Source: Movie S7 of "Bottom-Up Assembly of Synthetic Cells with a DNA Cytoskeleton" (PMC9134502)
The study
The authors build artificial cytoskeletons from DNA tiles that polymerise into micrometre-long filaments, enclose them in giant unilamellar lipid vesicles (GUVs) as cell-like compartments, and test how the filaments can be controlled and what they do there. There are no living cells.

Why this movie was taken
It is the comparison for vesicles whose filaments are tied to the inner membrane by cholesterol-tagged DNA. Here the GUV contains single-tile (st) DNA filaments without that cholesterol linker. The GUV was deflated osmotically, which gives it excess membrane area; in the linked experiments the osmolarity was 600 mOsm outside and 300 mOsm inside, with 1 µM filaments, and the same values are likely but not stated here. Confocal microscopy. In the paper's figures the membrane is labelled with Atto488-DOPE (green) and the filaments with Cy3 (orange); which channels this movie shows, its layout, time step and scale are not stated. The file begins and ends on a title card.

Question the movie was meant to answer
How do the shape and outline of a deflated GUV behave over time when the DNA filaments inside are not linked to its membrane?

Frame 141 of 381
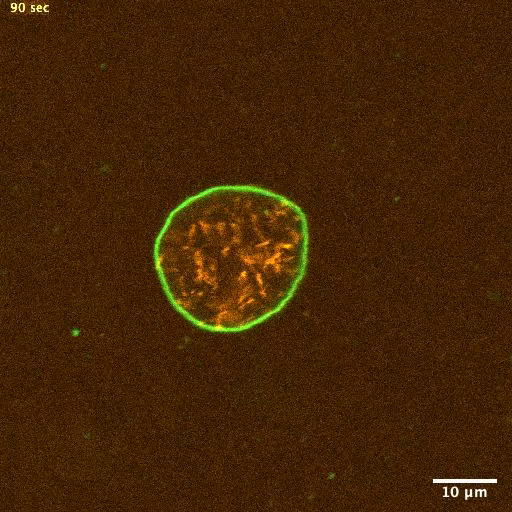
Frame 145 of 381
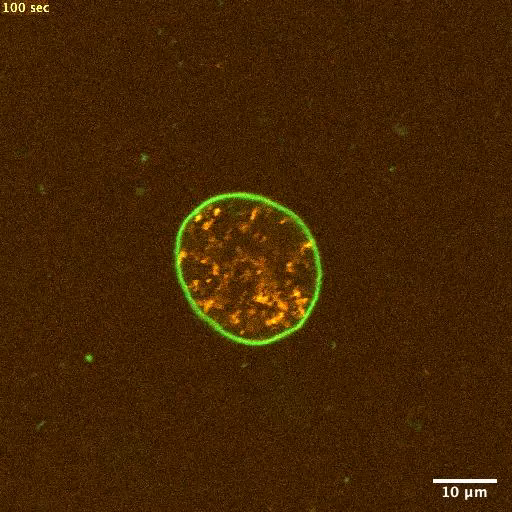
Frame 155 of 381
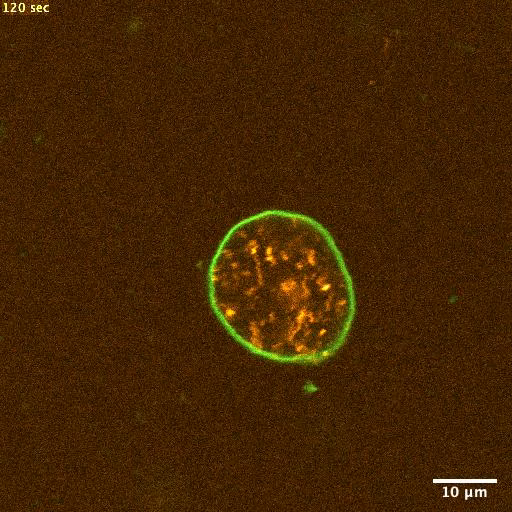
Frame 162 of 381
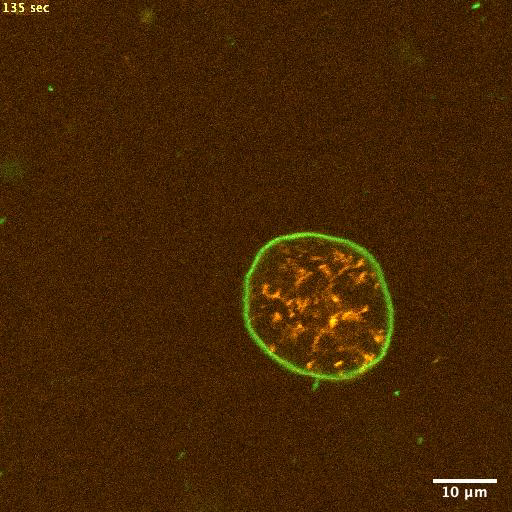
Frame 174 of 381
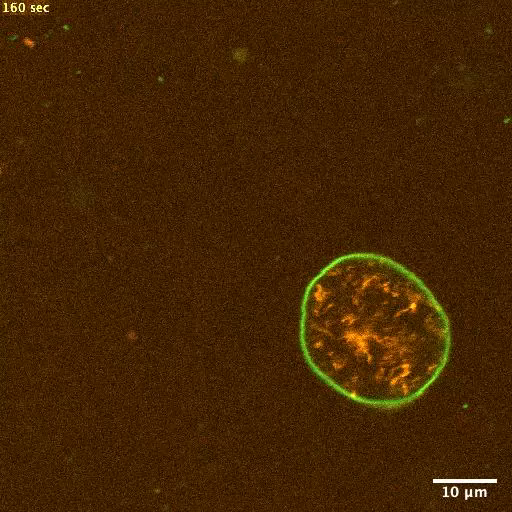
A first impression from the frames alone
An unlinked, soft vesicle keeps one elongation axis for more than a minute while its corners and dents turn over in seconds. Seen: short features vanish in one or two steps, but the long axis stays within roughly 20 degrees of one direction from 95 to about 182 s. It returns to the same direction after brief rounding at 125 and 155 s. Earlier the axis wandered. Established: long waves on a slack membrane relax slowly. Inference: returning repeatedly to one axis suggests more than a single slow wave, such as a prolate or flattened resting shape, weak adhesion to the chamber floor, or a flow bias. This matters because lasting shape in the linked vesicle is read as the linker's effect, and part of the shape lasts here without a linker.

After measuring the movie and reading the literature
A floppy vesicle keeps a preferred stretch direction
One slack lipid vesicle, whose DNA filaments are not tied to its membrane, wobbles about as fast as heat alone would make it, yet for its last 95 to 195 seconds of film it stays slightly stretched in nearly one direction, for reasons the movie cannot show.

What could not be tested comes first. This is one vesicle and one episode; neither opened movie (0 of 2) has another deflated unlinked vesicle, and there is no filament-free control, flow map or z-stack. One test came out undecided: a shape that wanders over 40-80 s under a fast wobble imitates the held axis with p 0.04-0.075.

The movie is the paper's unlinked control, meant to show that loose filaments do not hold a slack vesicle's outline. Short features do come and go. The observation that the overall stretch does not is right. I traced 79 distinct frames. The long axis lies within 20 degrees of 50 degrees in 33 of 36 frames from 95 to 182.5 s, against 5 of 38 before. It survives the dips at 125 and 155 s. It also mostly continues to the end (37 of 41). Edge choice and scan skew do not explain it, and the tracing passes a round control (S1) and a deformed one (S6).

The inference, more than one slow wave, is partly supported. The late second mode forgets deviations within 5 s, near the 5 s I calculate for a tensionless vesicle this size, and its steps match simulated thermal ones. A single relaxation time explains the record poorly (1 and 5 of 400). But axis persistence alone is ordinary: free elongated vesicles reach it in 1-68% of simulated runs. Persistence with fast relaxation is rarer, up to 2.1%, though a very slow process with added fast variance reaches 5-13%. The likeliest reading is therefore ordinary: a mildly elongated slack vesicle, wobbling thermally and turning slowly.

The cause of the direction is untested. For flow: drift is fastest late, and speed correlates with stretch overall (0.43). Against: early drift was nearly as fast without an axis, and the late correlation is -0.05. A bright object touches the lower rim at about 127-135 s, after the axis began. Filaments turn over between frames and lean across, not along, the axis. Defocus grows after 140 s.

The paper reports the fluctuations, shows 12.5 s of this vesicle and plots linked circularity only (caption). In this pair the linked vesicle differs in its corners: offsets near 0.03 in modes 3-5 against medians of 0.007, 0.007 and 0.002 here. In mode 2 the unlinked vesicle holds as much (0.034 against 0.024). That compares one vesicle of each, so the paper's contrast stands, with mode 2 a poor measure of it.

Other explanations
1. Free, mildly elongated vesicle with slow axis diffusion plus fast modes. For: two-timescale fit, p 0.04-0.075; order alone reached in 12-50% of runs at excess-area amplitude 0.20. Against: simulated free vesicles that persist usually keep more slow correlation (median lag-2 0.22-0.60; 0.09 seen). About 50%; ordinary.
2. Single-timescale slow wave. Against: 1/400 and 5/400. About 10%.
3. Flow stretching. For: over the whole movie speed and stretch along drift correlate at 0.43; drift is fastest in the late window (0.33 um/s against 0.22), and drift (30 deg) is 20 deg from the axis. Against: 0-47 s drift 0.27 um/s at 25 deg with no held axis; late correlation -0.05, early 0.21. Flow gradient not measured. About 15%.
4. Contact or tether. For: lower-right rim blurred late; a bright object lies beside the lower rim from about 107 s and touches or abuts it at about 127-135 s. Against: it is not seen there at 92 s, when the axis starts, nor after 137 s; the vesicle travels 54 um, 29 um in the late window, so it is not stuck. Weak sliding contact untested. About 10%.
5. Filament scaffold. Against: interior pattern correlation 0.14 after one frame; filament order under 0.1. Filament axis -35 to -71 deg in every period, in late frames tending across the outline axis (mean cos2 -0.38; early -0.04), not along it. About 5%.
6. Light-driven area gain. For: rim signal falls 171 to 92; section perimeter rises 70.6 to 71.3 um. Could add slack, not direction; compatible with 1. Untested.
7. Tracing, scan or focus artefact. Against: both edges agree, skew bound 0.004. Partly for: defocus grows from 140 s, but the axis is there at 95-140 s (order 0.92). About 5%.

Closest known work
Nearest opened: PMC12084157 (passages read). Same: equatorial contours of filament-containing GUVs split into Fourier modes with correlation times, and a passive reference following q^-3. Differs: active microtubules and motors; no persistent second-mode direction in the passages read.
PMC4500131 (passages read): flicker analysis of quasi-spherical vesicles by the Milner-Safran spectrum, 1 image/s. Same framework; empty vesicles, rigidity only.
PMC12095062 (passages read): RNA nanotubes deform GUVs along the cytoskeleton axis, with and without membrane-binding aptamers. Differs: circularity 0.8; here filaments do not lie along the long axis.
PMC13597639 (passages read): adhered vesicles in shear, aspect ratio changes about 1%; adhered throughout, unlike this drifting vesicle.
PMC12550850 (search abstract only): weakly adhered deflated GUVs.
Left as new: only the measured description, in one unlinked vesicle, of a persistent second-mode axis beside fast relaxation. Eight searches of titles and abstracts; absence there is weak evidence.

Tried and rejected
Rejected: repeated frames; scan skew; edge choice; filaments lying along the axis; single-timescale wave; pear shape, since mode 3 has order 0.29-0.46 between 95 and 182 s (0.92 after 182 s, during the focal change). Not rejected: two-timescale free shape, flow, sliding contact, light-driven slack. Corrected on checking: the bright object does touch or abut the lower rim; the first bootstrap used a narrow null and is superseded by; the axis mostly continues past 182 s.

